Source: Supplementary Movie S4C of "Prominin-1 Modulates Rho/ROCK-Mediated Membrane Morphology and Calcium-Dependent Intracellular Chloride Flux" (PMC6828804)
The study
The authors examine what the five-pass membrane protein Prom1 does in cultured cells, looking at cell shape and at intracellular chloride after calcium entry.

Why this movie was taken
It belongs to a rescue test in mouse embryonic fibroblasts from Prom1-knockout embryos, transfected with full-length Prom1 fused to YFP; companion movies show a control and a deletion mutant. Cells were loaded with MQAE, a dye quenched by chloride (brighter means less chloride), and the calcium ionophore A23187 (5 µM) was added at time 0. The YFP signal was used to identify transfected cells. The supplement lists this file as the GFP/YFP channel and its partner, S4D, as the MQAE channel; whether this greyscale file really shows YFP, or MQAE signal, is not certain from the frames. Single confocal view; the protocol gives 1 min intervals up to 15 min, matching the 16 frames. No clock is printed. Scale bar 10 µm.

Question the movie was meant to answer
Which cells carry the Prom1 construct, and how do their fluorescence and shape behave over time after the ionophore?

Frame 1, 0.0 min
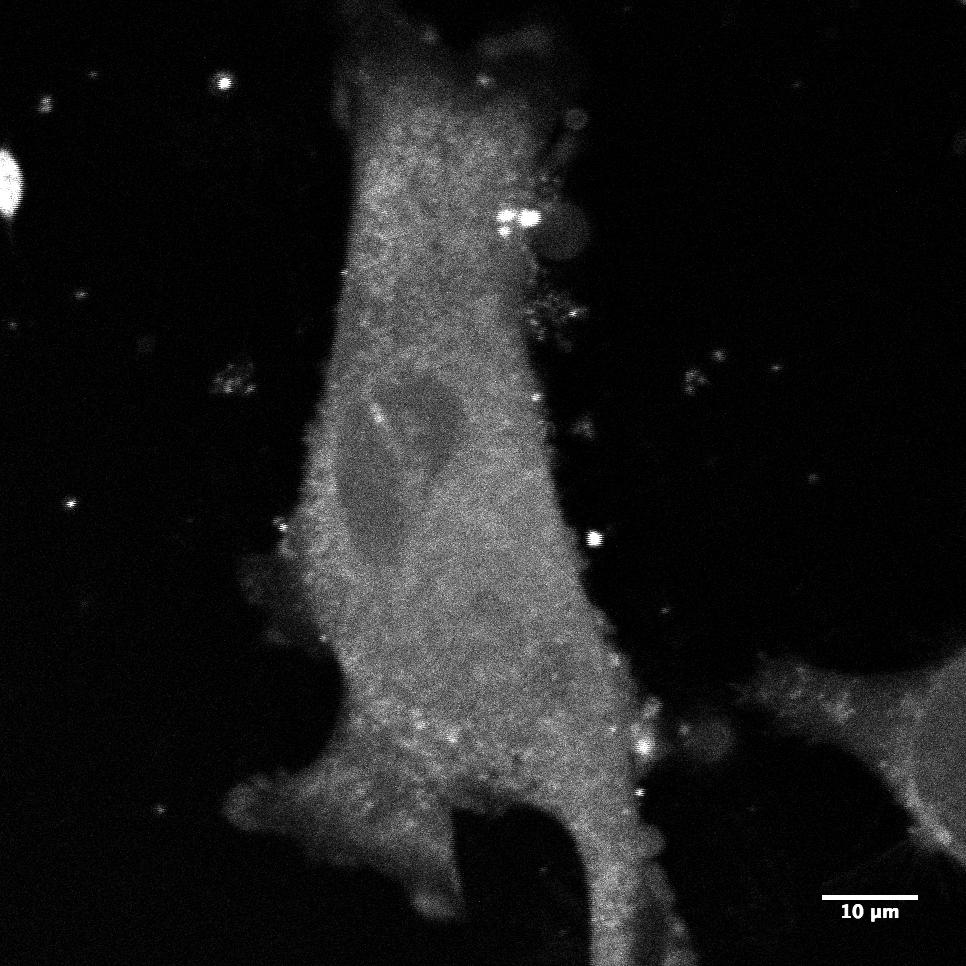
The system is a mouse embryonic fibroblast lacking its own Prom1, given Prom1-YFP to test whether the protein restores a calcium-triggered chloride response. Prom1 spans the membrane five times and in other cells concentrates in plasma-membrane protrusions (PMC11405016). A23187 carries calcium down its steep gradient into the cytosol; this can open calcium-activated chloride channels. Chloride then leaves or enters depending on membrane potential and its own gradient, and MQAE brightens if cytosolic chloride falls.

At ionophore addition the main cell is still well spread and elongated, with broad processes at both ends, so its adhesions and cytoskeleton are holding it under tension. Its cytoplasm is finely granular and fairly evenly bright, with brighter puncta, probably vesicles, near the lower processes. Two dimmer ovals separated by a brighter cleft are probably two nuclei or one deeply folded nucleus. Pale rounded bulges at the margin, one about 6 µm across by the upper edge, may be blebs already present. A second cell is partly in view.

The signal here is most likely MQAE, despite the file's listing: in the control and mutant sets the greyscale partner lights every cell, as a loaded dye would, while the other partner lights only some cells, as a transfected protein would. Brightness in this frame is therefore the chloride baseline, weighted by dye and cell thickness, and does not mark transfection.

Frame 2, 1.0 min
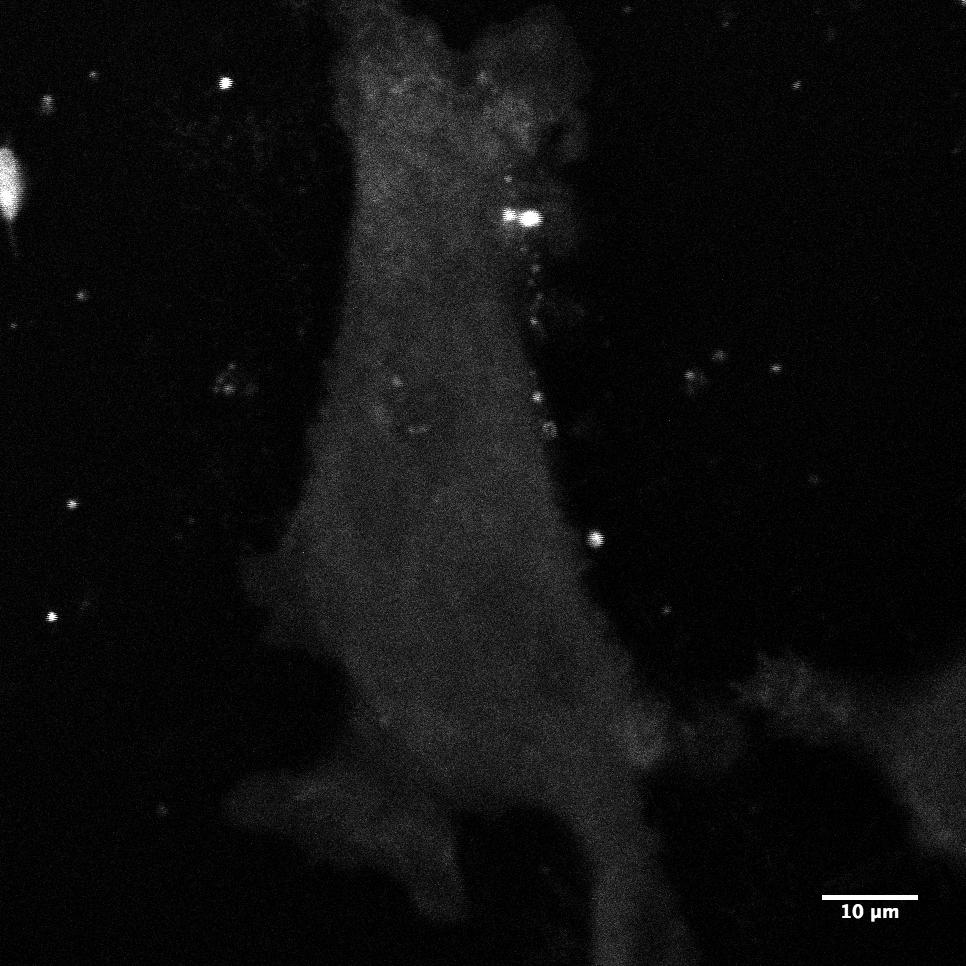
Within a minute of ionophore, the fibroblast stays spread and attached: its long sides and lower processes keep their outline, so calcium entry has not yet triggered wholesale contraction or rounding. Its cytoplasmic MQAE signal has dimmed to about a third of baseline, and the neighbour's nearly as far.

Much of this probably reflects a lower focal plane, close to the coverslip, where the cell is thin. The nuclei have almost faded, the vesicle-like puncta near the lower processes have gone, and thin lobed lamellae at the upper end are clearer. Particles outside the cell lose only about a third of their light, so a modest loss of illumination or collection may add to the effect. The pale bulge beside the cell body now looks more like a thin flap of lamella than the bleb suggested earlier. A rounded swelling on the lower margin, toward the neighbour, could be a new bleb, but focus might also reveal it.

Real dimming of MQAE would mean more chloride, or dye loss. The change of plane and the parallel loss in both cells prevent that reading, and nothing here can be credited to Prom1.

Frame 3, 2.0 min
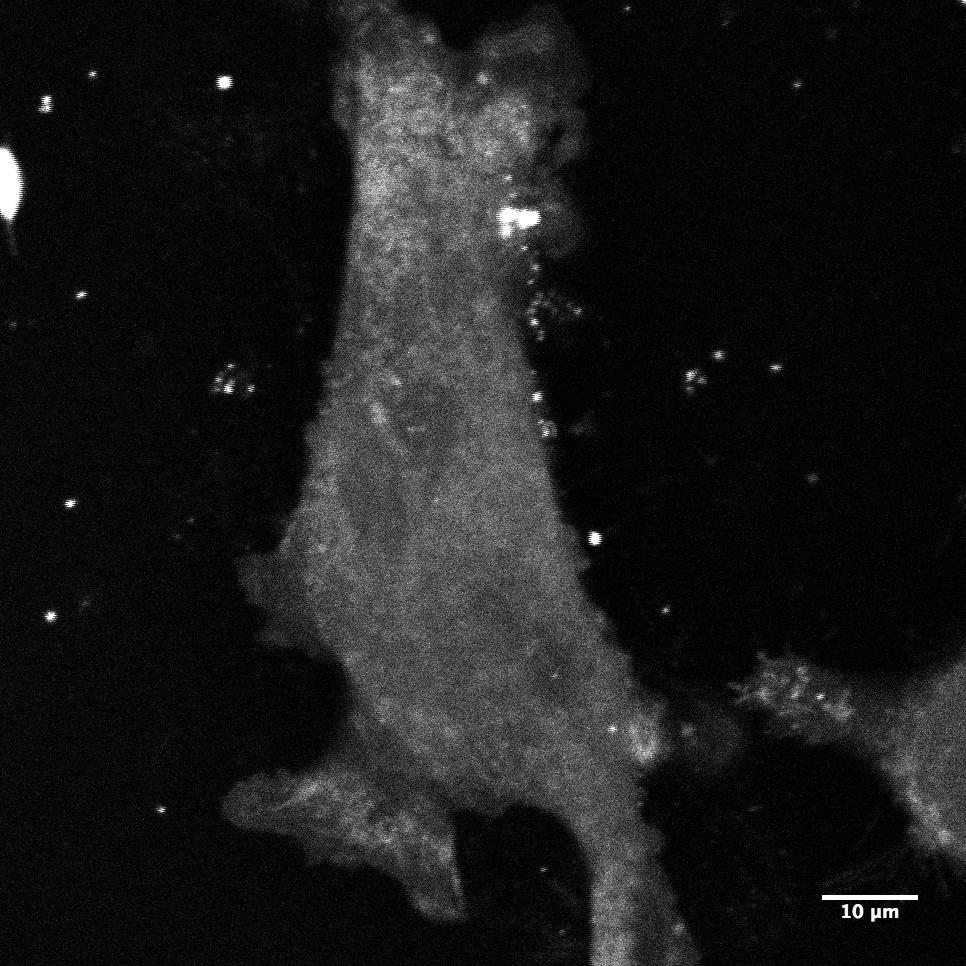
The fibroblast's outline holds between one and two minutes while its MQAE signal doubles: the lamellae, waist and lower processes keep their positions, so two minutes of ionophore have not caused measurable retraction. Its adhesions and cortex are evidently still bearing tension, even if calcium has begun to activate myosin.

The doubling is probably not a chloride response. The cytoplasm, its nuclei, the neighbour, most particles lying outside the cells and even the empty background all rise by a similar factor of about two, while the focal plane stays close to the coverslip. Chloride leaving a cell could not brighten debris, so a shared change in illumination, collection or fine focus is the simplest cause. The reversal also argues against bleaching or dye leakage as the main cause of the earlier dimming.

The swelling on the lower margin has not grown and now resembles a folded ruffle more than the new bleb suggested earlier. Puncta and spiky edges on the neighbour's process stand out more, possibly vesicles and microspikes brought into focus.

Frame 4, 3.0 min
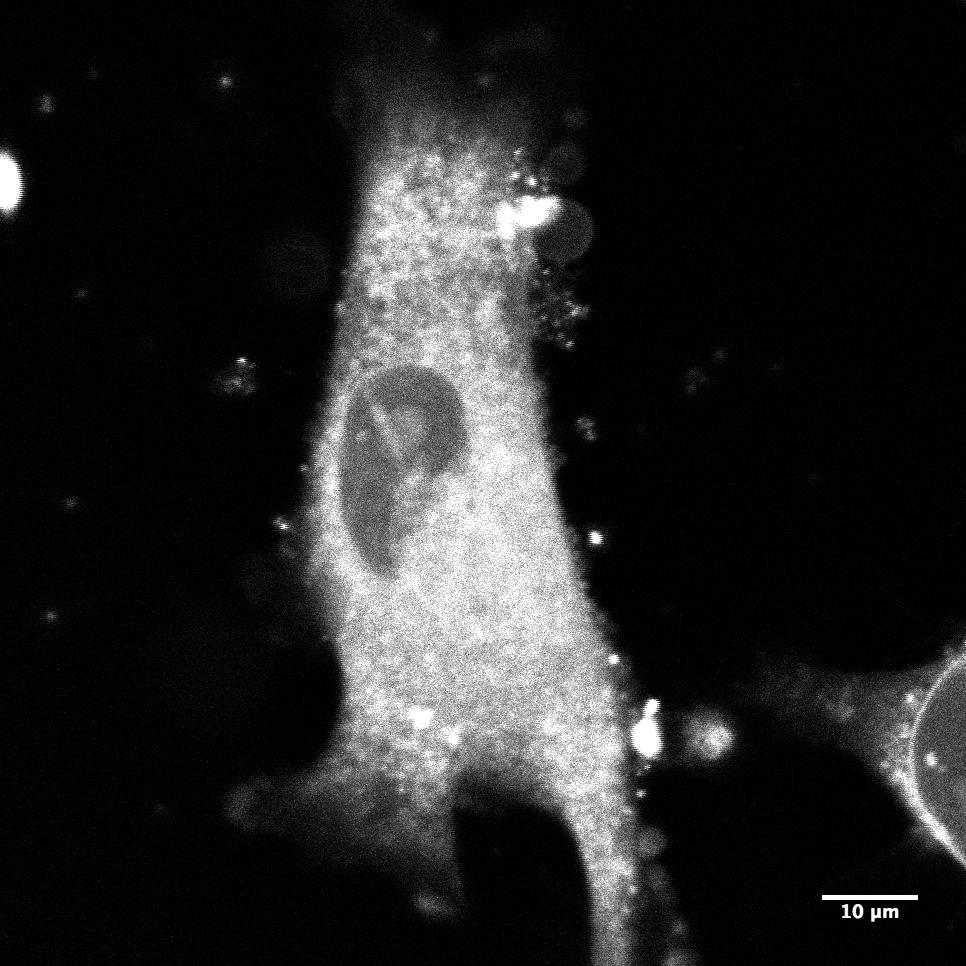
The fibroblast remains elongated and attached three minutes into calcium entry, with no clear contraction. Its cytoplasmic MQAE signal nearly triples in a minute, as the region around the neighbour's nucleus also brightens, but the thin lamellae blur, particles on the coverslip fade and the nuclei sharpen, so the focal plane has risen into the thicker cell body. Compared with ionophore addition, when the plane was similar, the cytoplasm is almost twice as bright and the nuclei only about a fifth brighter. Chloride loss could account for part of that, but the focal jump keeps it from being measured.

The main cell appears to have one deeply indented nucleus rather than two, with granular cytoplasm filling the notch. The neighbour's nucleus has a bright rim. That rim and the granularity suggest MQAE gathering in or around membranous organelles as well as lying diffusely in both nuclei.

Pale, smooth spheres stand beside the upper margin, the largest about 6 µm, with smaller ones along the lower process. They are probably blebs, cytosol pushed out where membrane has detached from the cortex. The largest was already present, at the same size, when ionophore was added, so calcium did not trigger it.

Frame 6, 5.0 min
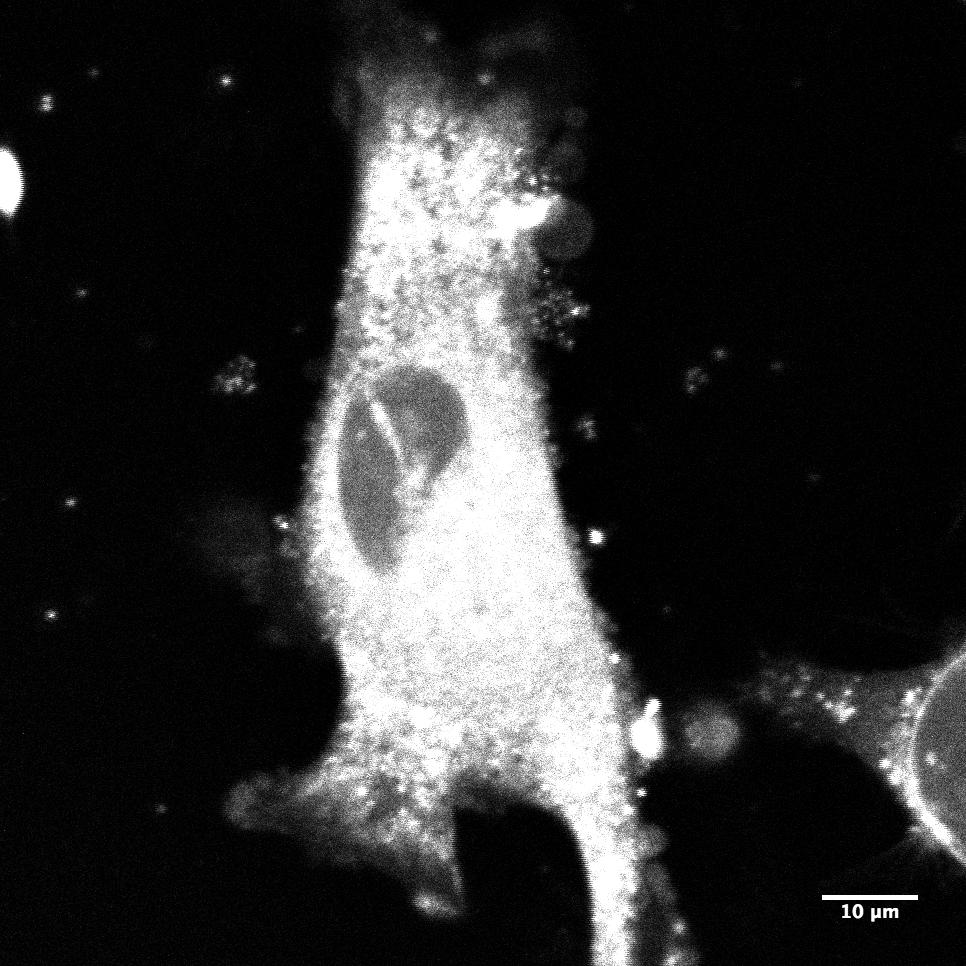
The fibroblast's cytoplasmic MQAE signal rises further between three and five minutes, approaching saturation, while the cell stays spread and keeps its waist and processes, so calcium entry still has not produced visible contraction. The rise would fit chloride leaving through calcium-activated channels. However, small ions cross nuclear pores freely, so a cytosolic chloride fall should also brighten the nucleus, which gains only about a tenth while the cell body gains at least a quarter.

Part of the change is optical: thin lamellae, coverslip particles and background brighten together by half or more as the plane settles back down. The neighbour's process also gains about half, proportionally more than the main cell body, mostly in sharpening puncta, so this interval shows no response peculiar to the main fibroblast.

A small pale sphere, absent from view at three minutes, now bulges from the cell margin near the nuclei, about 2.5 µm wide. Calcium entry promotes bleb expansion in other cells (PMC7817837), so this is a candidate new bleb. The largest sphere beside the upper margin keeps its size. The cleft now runs more sharply between the nuclear halves, leaving two closely apposed nuclei possible again, despite my earlier preference for one.

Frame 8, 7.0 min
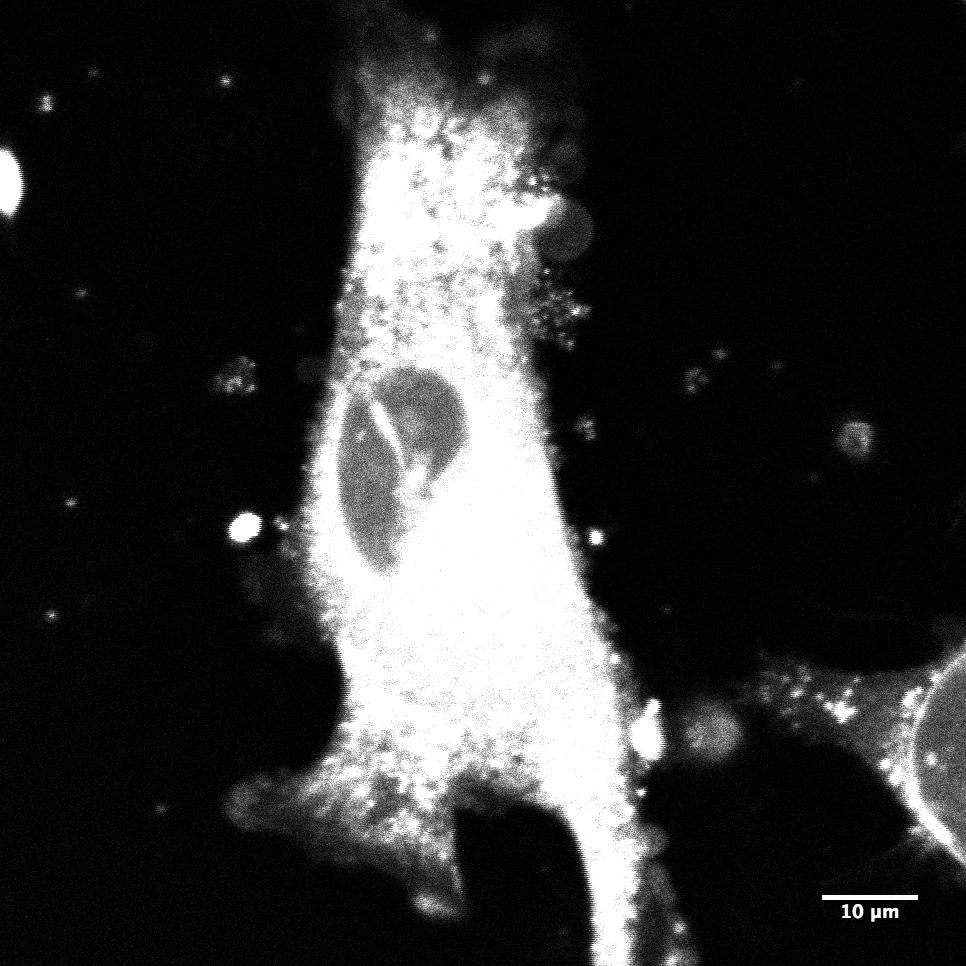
The fibroblast's thick central cytoplasm keeps brightening from five to seven minutes until much of it saturates, gaining at least a fifth where it can still be measured. The nuclei, the neighbour and the extracellular particles rise mostly by less than a tenth, and structures stay equally sharp, so a focus or illumination shift, which I favoured earlier, explains this later rise poorly. The companion YFP channel is flat over the same interval, so more material in the optical section is not the cause either.

This is the movie's best evidence for a real MQAE change in the main cell, in the direction of falling chloride. The nuclear lag still argues against a simple cytosolic fall reported by freely diffusing dye. Dye concentrated in or moving into cytoplasmic organelles would fit, and saturation hides the full size of the response.

The cell shows no retraction, so seven minutes of ionophore have not visibly overcome its adhesions. The pale sphere beside the margin near the nuclei has widened to about 3.4 µm, as a slowly inflating bleb would. The brilliant oval body beside the cell appeared within one minute where haze had been, so it is more likely a drifting particle than something the cell released.

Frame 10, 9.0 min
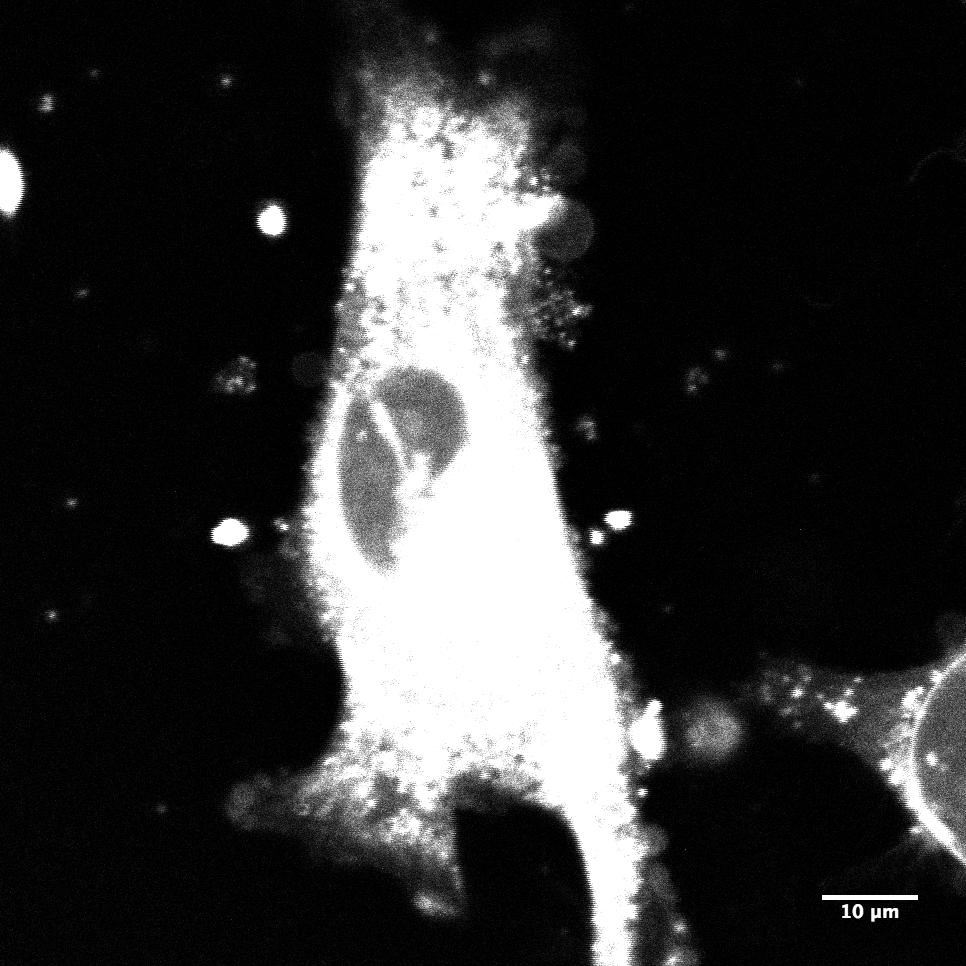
The fibroblast's MQAE signal is still rising at nine minutes, but only in the regions not yet saturated: the granular band above the nuclei fills in by roughly a tenth, leaving fewer dark gaps where organelles probably exclude the dye. The nuclei and the neighbour hold steady, and so do the thinner edges of the main cell, which suggests that the rise is confined to the thick cytoplasm and may be slowing. The YFP companion stays nearly level, so the change belongs to the dye rather than to the amount of cell in view.

The cell's adhesions still hold its waist and processes in place. The large pale sphere by the upper margin keeps its size, as expected of a stable or detached bleb. The one near the nuclei keeps growing, from about 3.4 to 4 µm, without dimming. That is much slower than the tens of seconds usual for blebs inflated by cortical contraction elsewhere, so gradual swelling of loosened membrane is more likely.

More brilliant bodies now lie outside the cell, one about 9 µm from its margin, while the earlier oval one has turned and shifted outward. None was seen to emerge from the fibroblast, which supports drifting debris, perhaps fragments of other cells, over ionophore-triggered shedding.

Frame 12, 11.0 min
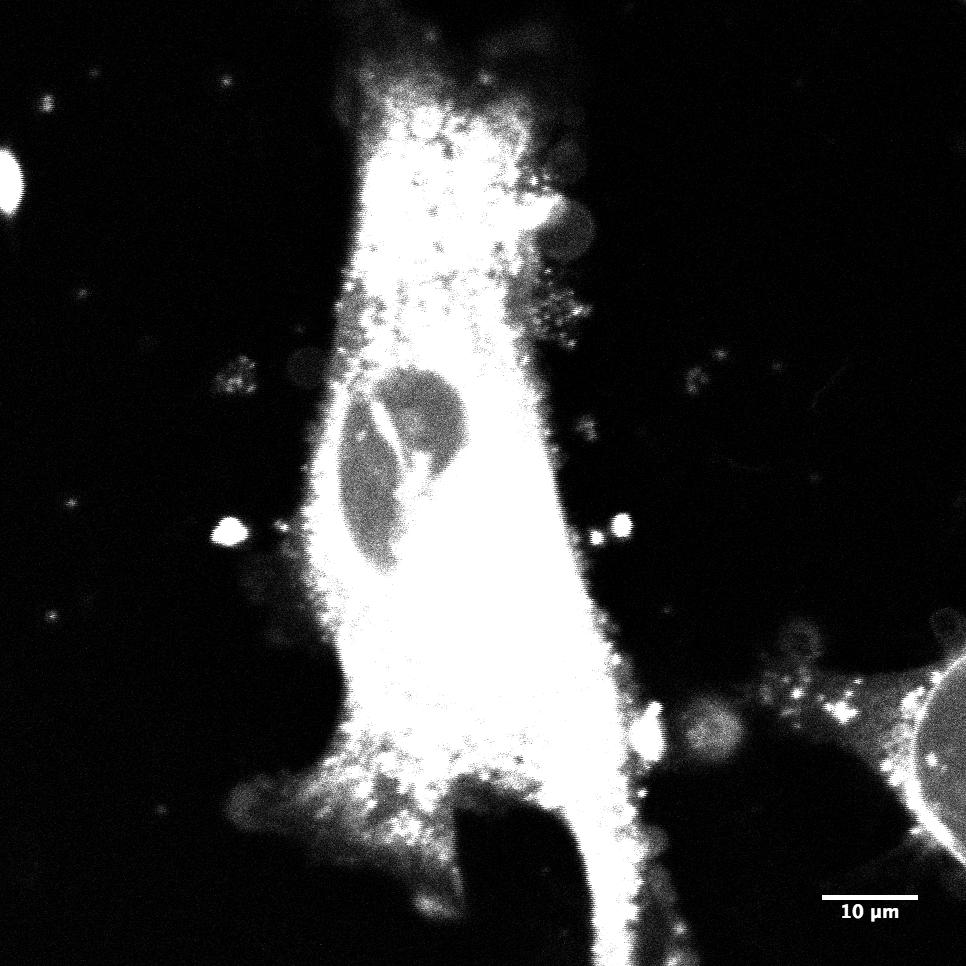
The main fibroblast's slow bleb goes on inflating: the pale sphere beside its nuclei reaches about 4.6 µm at eleven minutes, while the older spheres by its upper margin and its attached processes stay unchanged. The neighbour may be making one too, since the haze on its margin above the nucleus has resolved into a small sphere, brighter at the rim than inside, as labelled membrane around dilute contents would be. Calcium can weaken the hold of the cortex on the membrane, so both are plausible late effects of the ionophore.

A larger rim-bright sphere, about 4 µm across, sits beside the neighbour's process. It is more likely a drifting vesicle than a bleb: no neck joins it to the cell, and at ten minutes a brilliant loose body lay only a few micrometres away, so it may be that body tumbling through the optical section. Another brilliant body, 9 µm from the main cell, also vanished within one minute, strengthening the case for drifting debris.

The main cell's MQAE signal gains only a few percent where it can still be measured, so the rise has nearly stopped there, although saturation hides the brightest cytoplasm. Strong signal has not been accompanied by retraction.

